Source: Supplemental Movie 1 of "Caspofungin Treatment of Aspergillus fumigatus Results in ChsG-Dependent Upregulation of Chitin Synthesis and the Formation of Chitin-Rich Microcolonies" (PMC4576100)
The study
The authors expose the mould Aspergillus fumigatus to caspofungin, an echinocandin drug that inhibits synthesis of the cell wall polymer β-1,3-glucan, and examine growth, shape and cell wall chitin in the wild type and chitin synthase mutants.

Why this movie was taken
It follows a single germling live in a microfluidic perfusion chamber while the medium is changed. Grey single-panel image, apparently DIC; no fluorescence is seen in the two frames checked. Captions in the frames name the medium: the first reads "Sabdex" (Sabouraud dextrose broth), the last "fresh Sabdex" (drug-free). It probably matches the series without CaCl2 and calcofluor white pretreatment: about 6 h in Sabdex, 6 h in 32 µg/ml caspofungin, then 8 h in fresh medium. This match is inferred from the labels. The strain is probably wild type, but is not stated for this movie. Frame interval is not given and no clock is seen in the frames checked. Scale bar 20 µm.

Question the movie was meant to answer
What happens to the shape and growth of the fungus when caspofungin is added, and when it is removed?

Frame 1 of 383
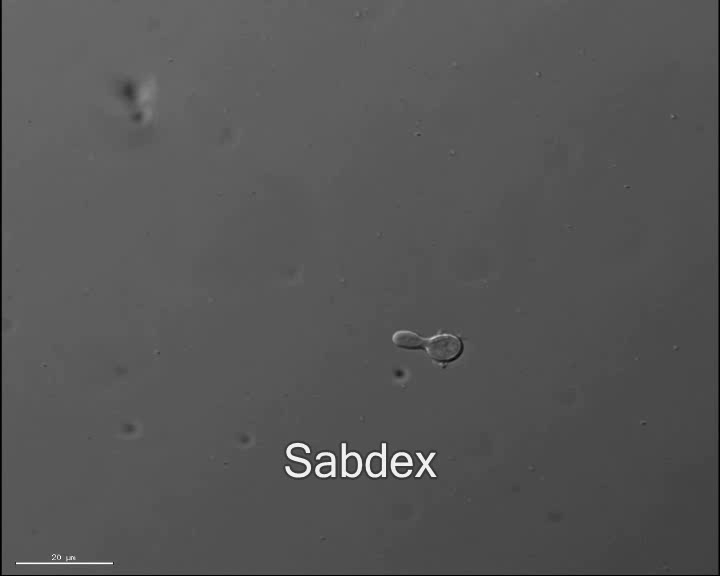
A conidium of *Aspergillus fumigatus* has broken dormancy and is becoming a hypha in drug-free Sabdex. Its rounded body is about 7 µm across, against 2–3 µm for a resting conidium in other work, so it has probably already swollen by taking up water and adding wall all over its surface. It has since switched to polarised growth: a single germ tube, about 7 µm long and 3–4 µm wide, projects from one side through a narrower neck. The tube has a smooth, rounded end and no branches, and both compartments look intact, with fine texture in the spore body.

In growing hyphae generally, actin and microtubules bring secretory vesicles to the apex, where membrane-bound synthases make β-1,3-glucan and chitin. Turgor stretches this fresh, pliable wall, which stiffens by cross-linking behind the tip, so extension stays tubular. Caspofungin blocks the glucan synthase, so the tip should be the most vulnerable site. The experiment asks whether the tip then stops, swells or bursts, whether the cell can keep growing, perhaps by reinforcing its wall with chitin, and whether normal hyphal form returns after washout. DIC shows shape and integrity here, not wall composition, and one frame cannot show the growth rate.

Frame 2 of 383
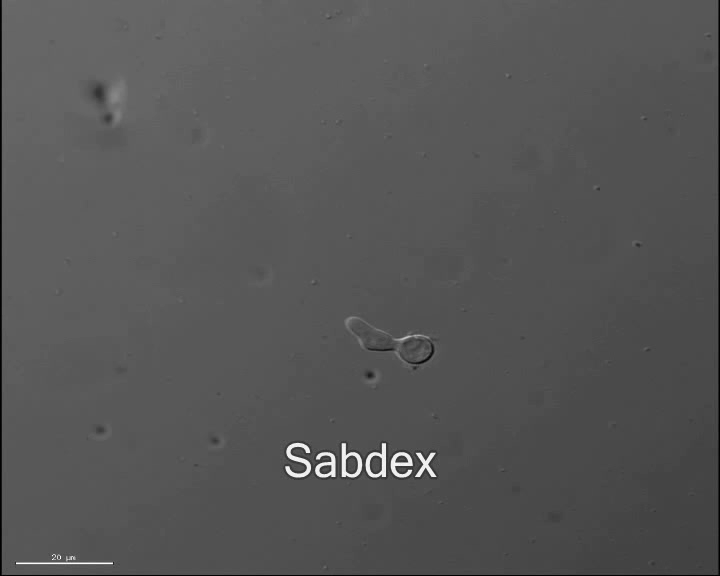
The germling is extending by polarised growth in drug-free medium. Measured from the spore body, which rules out the sideways drift of the whole field, the germ tube has lengthened from about 7 to 13 µm, while the body stays about 7 µm across. New surface is therefore going mainly into the tube, as expected if secretory vesicles and wall synthases are concentrated at its apex.

The newest part turns by roughly 45–50° from the older part, giving an elbow. The growth site has probably shifted to one side of the apex, as the tip-organising vesicle cluster can do in other hyphae. The tip remains smooth and rounded and the cell intact, so wall supply seems to match turgor-driven expansion. Rounded outlines in the spore body may be vacuoles.

The two frames are two separate time-lapse images, so no rate can be read from video frame number. If the inferred 6 h in Sabdex is right, images lie about 30 min apart and this is about 0.2 µm/min, a modest rate for a young germling.

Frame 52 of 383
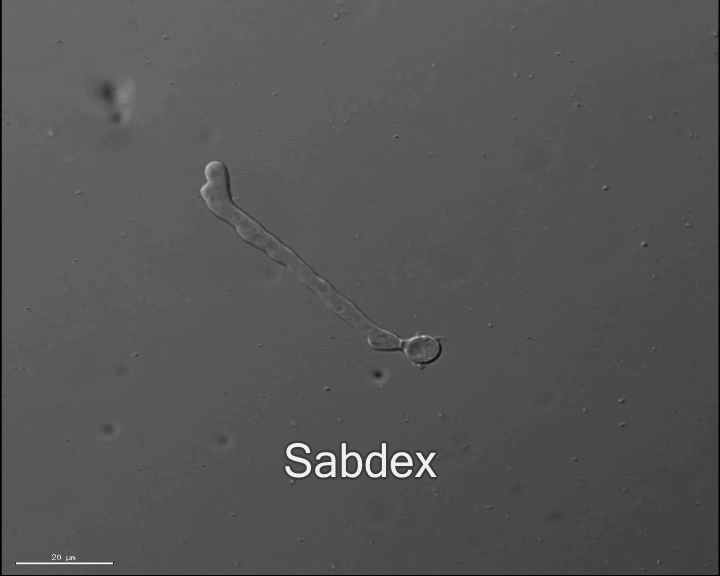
The hypha sustains apical growth in drug-free medium, lengthening from about 13 to 64 µm while the spore body stays near 7 µm. The first elbow stays about 6 µm from the neck, so almost all new length is added beyond it, consistent with rapid stiffening of the wall behind the tip. Oval compartments, probably vacuoles, now fill much of the older tube, as in other hyphae where they occupy space behind the advancing cytoplasm.

Each time-lapse image is held for about nine video frames, so the apparent pauses are not pauses in growth. The tip gains about 8–11 µm per image, a nearly steady rate. If images are about 30 min apart, this is roughly 0.35 µm/min.

Last, the apex turns by about 40°, leaving a blunt shoulder on the old axis. The growth site probably moved off-centre, leaving the former tip behind, although an incipient branch is possible. With the caption still reading Sabdex, this bend and slight widening are baseline irregularity, not evidence of a drug effect.

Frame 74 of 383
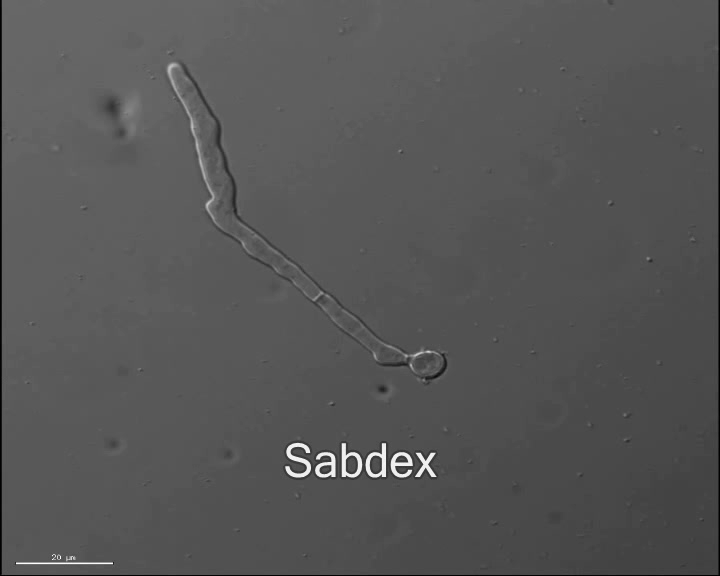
The hypha has divided its older tube with a first visible septum while continuing to grow at its tip in drug-free medium. The apex adds about 30 µm, bringing total length to roughly 94 µm. It advances about 11 µm in the first step between distinct images and 19 µm in the next, suggesting acceleration if they are evenly spaced.

The septum becomes distinct about 26 µm from the spore body, far behind the apex. In *Aspergillus* generally, an actomyosin ring guides inward wall growth, leaving a central pore; DIC does not resolve that here. In other work, *A. fumigatus* mutants that cannot make septa suffer widespread hyphal damage and loss of viability under echinocandins [PMC8376064], so this one could matter once drug arrives.

The shoulder at the bend persists without growing out, so it could be an abandoned tip or a dormant branch site. The new segment widens to about 5 µm, then narrows toward the apex, showing that width already varies without caspofungin.

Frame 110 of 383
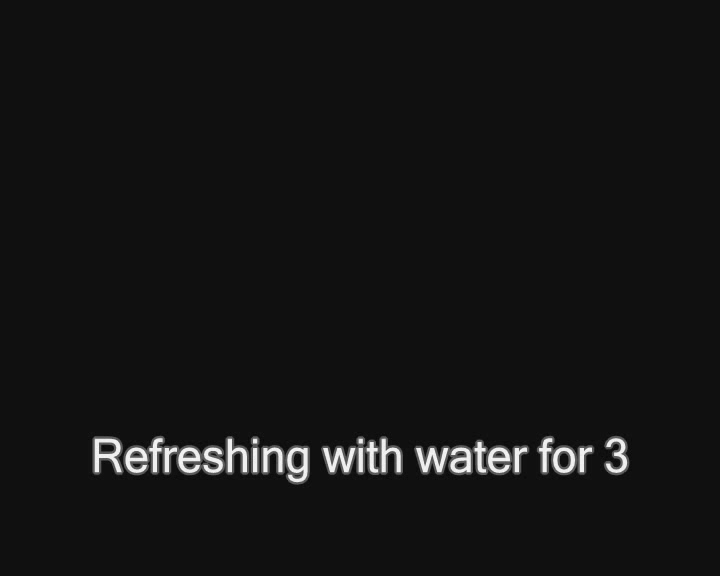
The fungus turns from one growing tip into a branching mycelium, still in drug-free Sabdex. The main apex first slows and broadens to a blunt end, then resumes as a narrower, wavy hypha from one side and leaves view. A second septum forms near the old bend, and three lateral branches follow, one in each of the resulting compartments. The first starts just on the spore side of the first septum and reaches roughly 42 µm, gaining about 19 µm in the last step alone; the second arises just beyond that septum and hooks back; the third reaches about 18 µm. So each compartment can set up its own growth site, probably by recruiting polarity proteins and vesicle traffic. Branches close to septa are common in other filamentous fungi.

The third branch grows from the bend's shoulder, so that site was still able to start growth.

The caption then announces a water rinse, which lowers external osmolarity and may transiently raise turgor; the fungus is not visible, so its response is unknown. Curves, blunt tips and frequent branching therefore belong to the pre-drug baseline.

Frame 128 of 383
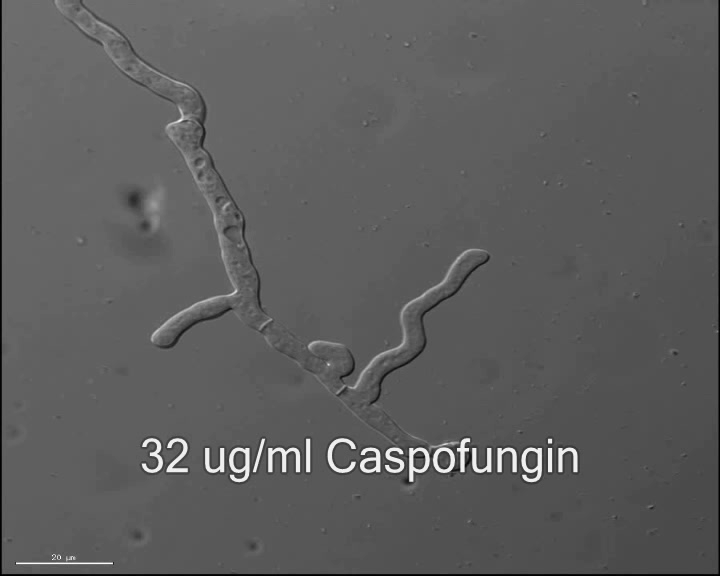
The mycelium has come through the water rinse intact and is now captioned as being in 32 µg/ml caspofungin, but its branches have almost stopped extending and one is swelling. Measured from its septum, the first branch is only about 3 µm longer than before the rinse, against about 19 µm in the previous step, and its new end is broader. The third gains about 2 µm, against about 10 µm. The hooked branch has thickened enough to close most of the gap in its hook. The tips stay smooth and closed, so any rise in turgor during the rinse did not burst the walls in view.

Slow extension with widening would fit caspofungin blocking new β-1,3-glucan at the apices, so that fresh wall spreads instead of being drawn into a tube. The rinse removed nutrients and osmotic support as well, so it could equally have halted the tips. Caspofungin does not dissolve existing glucan, so mature walls should hold.

How long the drug has acted is unknown. The main tip lies out of view, so these branch tips are the accessible test sites, and the two septa could confine damage if one fails.

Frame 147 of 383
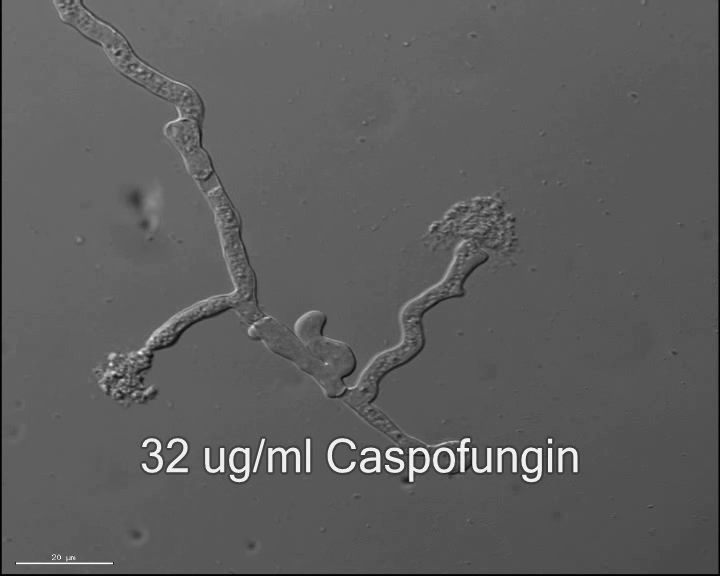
Caspofungin has made growing tips fail, while septa keep the loss from spreading through the hypha. The first and third branches burst at or near their apices and expel granular cytoplasm within one step between distinct images. Their compartments turn coarse and the main tube narrows, as expected when turgor is lost. Probably the tips kept inserting membrane and stretching without enough new β-1,3-glucan.

The compartment between the two older septa survives and swells. Its hooked branch inflates and sprouts a broad, rounded lobe, and a small bulb then appears beside the septum facing the burst third-branch compartment. Growth thus continues, but no longer as a narrow tube. Chitin reinforcement could explain its survival, but DIC cannot show it.

A third septum becomes distinct in the same image as the bursts and bulges toward the emptied side, indicating a pressure difference. The compartment beyond stays smooth at first, then turns granular and shrinks from its wall, perhaps after a rupture out of view. In other work, Woronin bodies plug septal pores after such damage [PMC5345055].

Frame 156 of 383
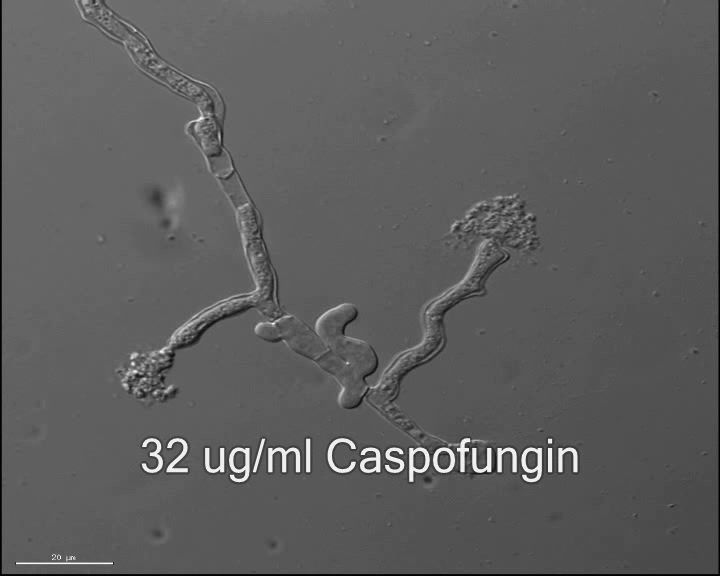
The surviving compartment keeps growing in caspofungin and now divides, while its burst neighbours decay as dead shells wherever they can be seen. After no change across held images, one step brings three outgrowths: the bulb beside the septum facing the third-branch compartment becomes a blunt lobe about 5–6 µm long, the hooked branch's lobe lengthens by roughly 2–3 µm, and the corner beside the spore-side septum balloons outward. Growth at several sites suggests that polarity is no longer held at one apex. Both end lobes sit beside septa next to dead compartments, perhaps the start of regrowth from there.

A new cross-wall appears across this compartment, so septum formation still works without normal glucan synthesis. Chitin probably carries much of it, and it would limit loss if a lobe bursts.

In the burst compartments, granular remains shrink from walls that keep their tubular form, so the older wall outlasts the cell. Beyond the third septum the contents also retract further, supporting death there. That septum stays curved, so its shape is probably now fixed rather than a sign of current pressure. The spore end lies behind the caption and cannot be judged.

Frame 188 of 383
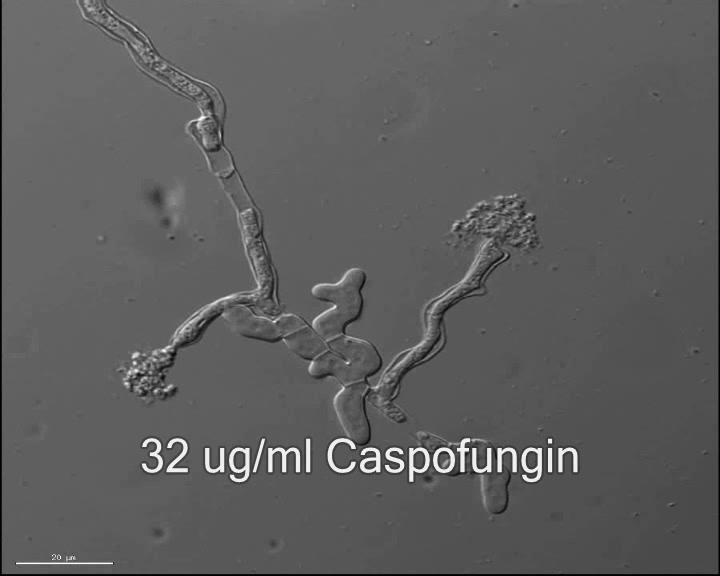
The fungus is now recovering in the presence of caspofungin. Its surviving compartment enlarges over three steps, and no new bursting is visible. The lobe beside the dead third-branch compartment reaches about 13 µm and the one by the spore-side septum about 15 µm. The hooked branch's lobe lengthens and forks late into two blunt tips, while another bulge forms beside the internal cross-wall. Growth sites can therefore still be set up, but the new parts stay broad and lobed, probably because wall lacking normal β-1,3-glucan yields over too wide an area. A compensatory increase in chitin, widely reported in *A. fumigatus* under echinocandins [PMC5872308], could explain why these tips now hold.

Cross-walls appear at the neck of the spore-side lobe and at the base of the hooked branch, so septation continues and would isolate these outgrowths if they burst.

Near the spore body, a smooth lobe emerges and then advances about 4 µm per step, although contents in the adjoining tube have shrunk into fragments. A living cell must therefore remain at the spore end, probably behind an unseen septum.

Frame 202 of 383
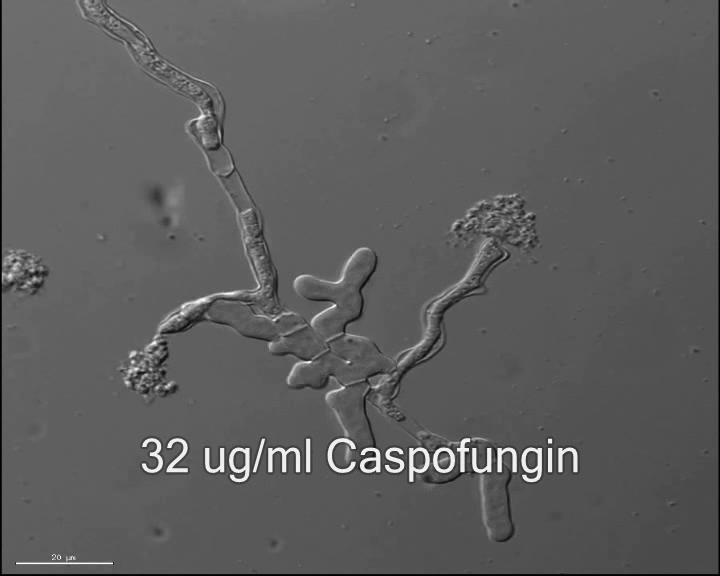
The surviving fungus keeps growing in caspofungin, and its outgrowths now hold without visible bursting. Over two steps, the hooked branch's two tips each lengthen by about 4–5 µm, the bulge beside the internal cross-wall extends by about 5 µm and becomes lobed, and a new bud forms nearby. The spore-end lobe advances a further 7 µm as a stout tube of fairly even width, and a second swelling starts beside its base. Some tips can therefore hold a direction, although the compartment still makes many competing ones. Stiffer, perhaps chitin-rich wall could explain this, but DIC cannot show it.

The lobe beside the third branch extends along the dead tube, or into it, and the shell shifts and bulges. The corner by the spore-side septum becomes a point reaching the dead first branch's base; whether it enters that shell is unclear. Both advances show enough turgor to drive expansion.

A granular clump appears at the field's edge, possibly cytoplasm from a rupture out of view, though it could have drifted in.

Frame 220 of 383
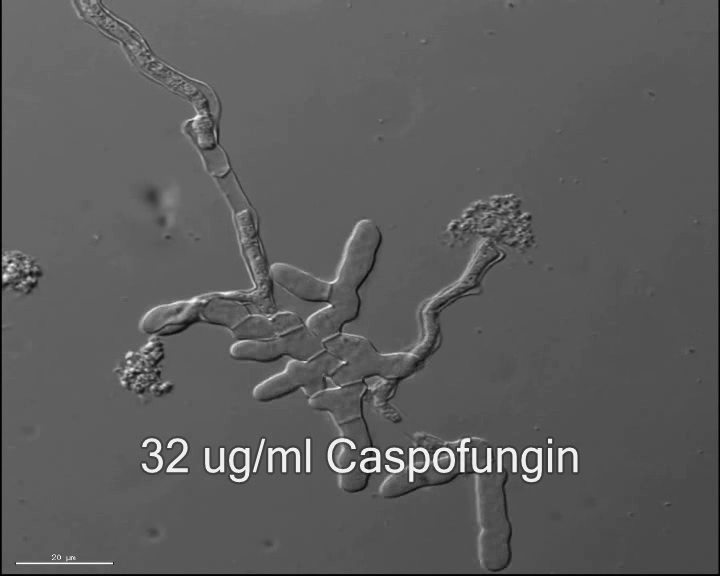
The fungus is regaining tube-like growth in caspofungin, and one tip emerges from the shell of a dead branch. Over two growth steps with no new bursting, the hooked branch's tips each advance about 5–7 µm, the two outgrowths near the internal cross-wall about 7 µm, and the spore-end tube about 7 µm. The former buds are now blunt fingers, so each tip confines expansion better, although many still compete. Probably more chitin or another wall polymer now supports them; in other work, β-1,3-glucan synthesis returns under the drug only after two to three days [PMC5872308].

At the third branch, a smooth, rounded living tip emerges at the ruptured end, so the lobe there has probably grown inside the shell. Such intrahyphal regrowth from a septum is known in caspofungin-treated *A. fumigatus* [PMC12884456], and the empty shell may guide and support a weak new wall. Smooth cytoplasm also covers the first branch's base, either inside it or passing across it.

New cross-walls appear in the third-branch lobe, then in the spore-side lobe and at the base of one hooked-branch arm, limiting future loss. The second spore-end swelling lengthens into a tube, confirming live cytoplasm there.

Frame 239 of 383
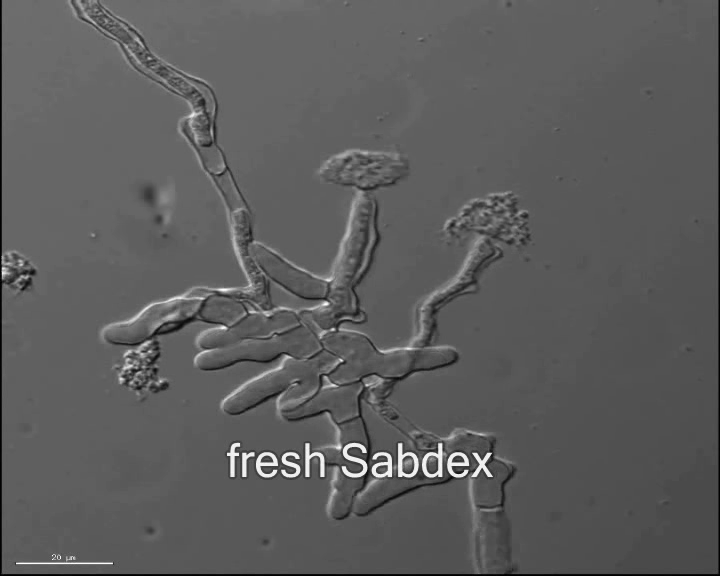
One of the longest tips built under caspofungin bursts around the change to fresh Sabdex: the loss is first seen in the first distinct image after the new caption. The hooked branch's long arm expels granular cytoplasm from its apex and its contents shrink from the wall. The rupture happened somewhere between this image and the last one in drug, so it may have preceded the exchange, or residual drug, weak old wall or an osmotic change could explain it. The shorter arm stays smooth behind its basal cross-wall, and the adjoining compartments survive too, so the cross-walls made in caspofungin contain the loss. In the spore-end tube, a new septum has formed and contents beyond it then appear retracted, perhaps after a rupture out of view.

Elsewhere growth continues. The third-branch tip and the fingers beside it advance about 7–8 µm over two steps, mostly as blunt tubes, and further buds appear. The cell at the first branch's base extends across or through the side of that dead branch as a tapering finger, so it is not following the shell. Normal thin hyphae have not yet returned.

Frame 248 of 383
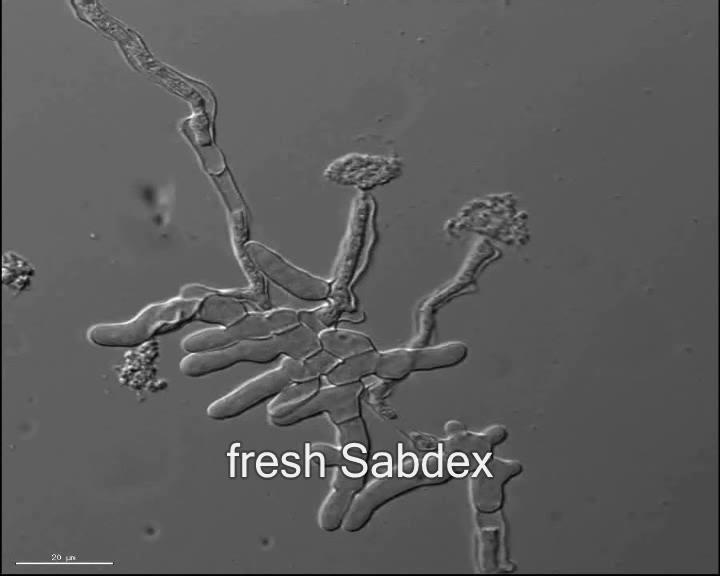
The fungus is growing again in drug-free medium, but it still builds many blunt tips and has not resumed thin hyphae. In the single growth step seen here, the third-branch tip, the three fingers beside it and the two tubes near the spore end each advance about 3 µm, similar to the previous step. The shorter hooked-branch arm moves by only about 1 µm. Three rounded buds, about 3–4 µm across, appear on the living spore-end cell, so new growth sites outnumber any that have been given up. Glucan synthesis may be returning, but shape alone cannot show this.

Several cross-walls now divide the swollen central region, including one at a finger's base, so a further burst would cost little.

The burst arm's contents shrink more and no new rupture is visible. In the spore-end tube, contents withdraw from the septum, which now bows toward them. This supports my earlier suspicion of turgor loss there, while the living cell behind the septum remains pressurised.

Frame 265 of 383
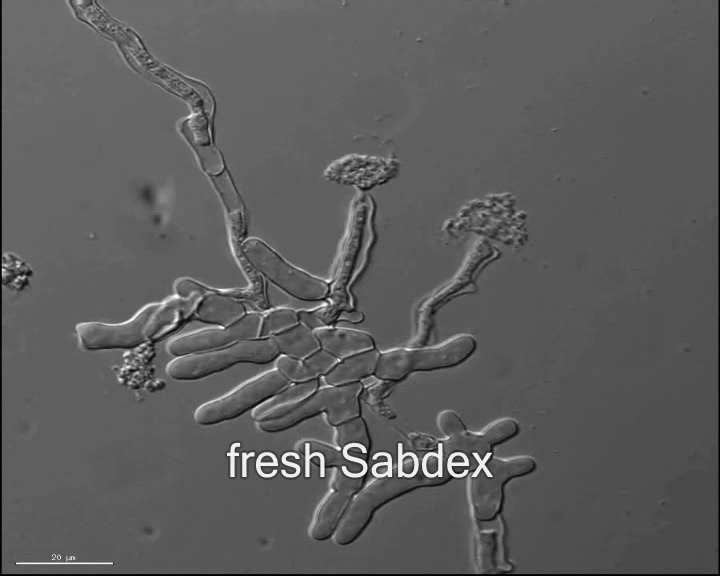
The fungus continues to favour elongation over swelling in drug-free medium, most clearly at growth sites started after washout. In the single growth step here, the three buds on the living spore-end cell lengthen by about 3–4 µm into fingers about 4.5–5 µm wide, only slightly narrower than the 5–6 µm tubes begun under caspofungin and still wider than the 3–4.5 µm germ tube. Walls made after washout may contain more β-1,3-glucan and yield over a smaller area, but so small a difference in such short, young fingers is weak evidence.

The fingers beside the third branch and the paired spore-end tubes add about 3 µm each, so extension is not yet accelerating. The shorter hooked-branch arm barely grows. The curved end of the spore-end cell pushes about 2 µm into the dead compartment beyond it.

The third-branch tip advances about 2 µm, but its dome becomes a flat, angular end and the old tube behind looks more creased. This may be turgor loss, although its contents remain smooth and no cytoplasm is newly expelled; a tip preparing to split could look similar. A lobe near its base enlarges.

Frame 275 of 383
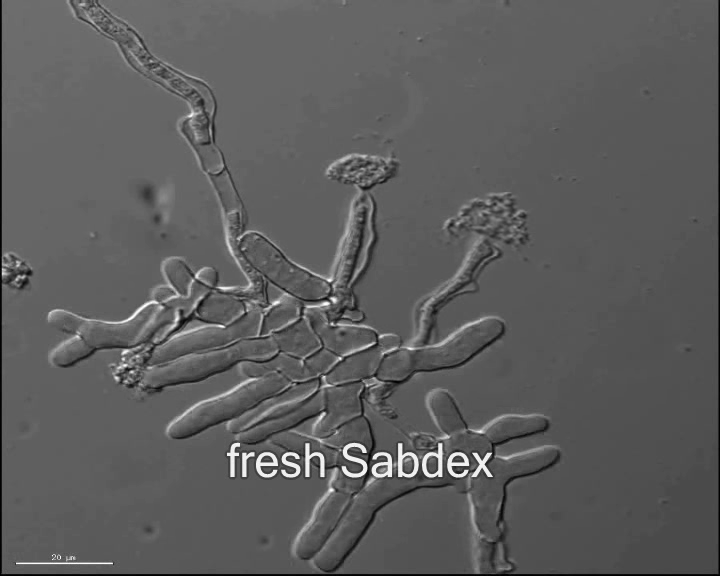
The fungus resumes apical growth by splitting a stalled tip and starting new branches. The third-branch tip replaces its flat, angular end with two rounded apices at the corners, and over two growth steps these reach roughly 5–6 µm beyond the old end. This rules out the lasting turgor loss I considered: the tip was preparing to split. The central wall had probably stiffened, so vesicle delivery shifted to two sites beside it. Several rounded lobes also appear near that branch's base, and small buds form along the central cells, so branching remains unusually dense.

The spore-end fingers and paired tubes add about 5–7 µm each, roughly 3 µm per step, showing steady rather than accelerating growth. The shorter hooked-branch arm mainly widens. Behind the spore-end septum, the living cell's end bulges further into the dead compartment, perhaps the start of regrowth through it. No new burst is visible, consistent with walls now withstanding expansion, although glucan recovery itself is not shown.

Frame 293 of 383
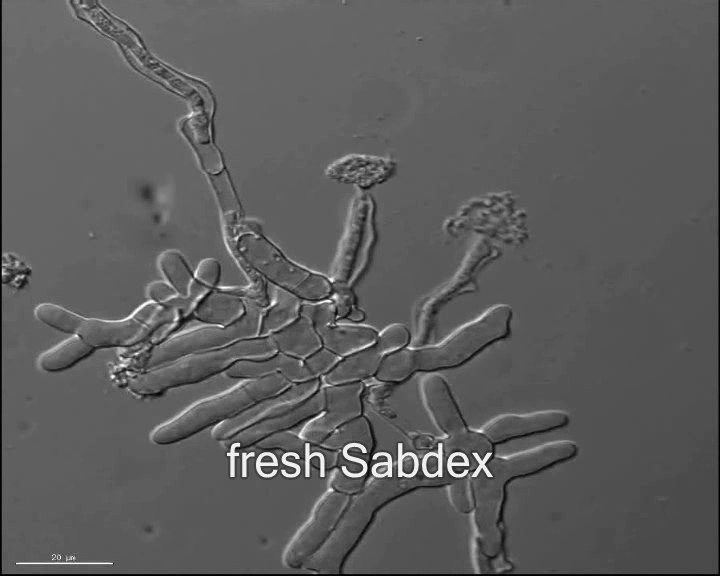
The fungus regrows from many tips in drug-free medium, including from an arm that had almost stopped. In a single growth step, the three spore-end fingers add about 3–4 µm each, and a rounded lobe on the same cell lengthens into a fourth finger. The split third-branch apices add about 3 µm each, with no sign of one dominating. Behind the spore-end septum, the bulge pushes about 4 µm farther into the dead compartment, strengthening the case for regrowth through that shell.

A faint, blurred outline appears just outside the end of the shorter hooked-branch arm, next to the dead main tube. The arm keeps its width and clear outline and shows no spill of granular cytoplasm, so this is more likely a bud arising above or below the plane of focus than a leak. A new cross-wall divides the arm near its base, and its contents look more granular, as if the older part is being partitioned and filled with vacuoles.

The finger beside the first branch advances only about 2 µm and its apex turns angular, as the third-branch tip did before splitting; tip failure is also possible.

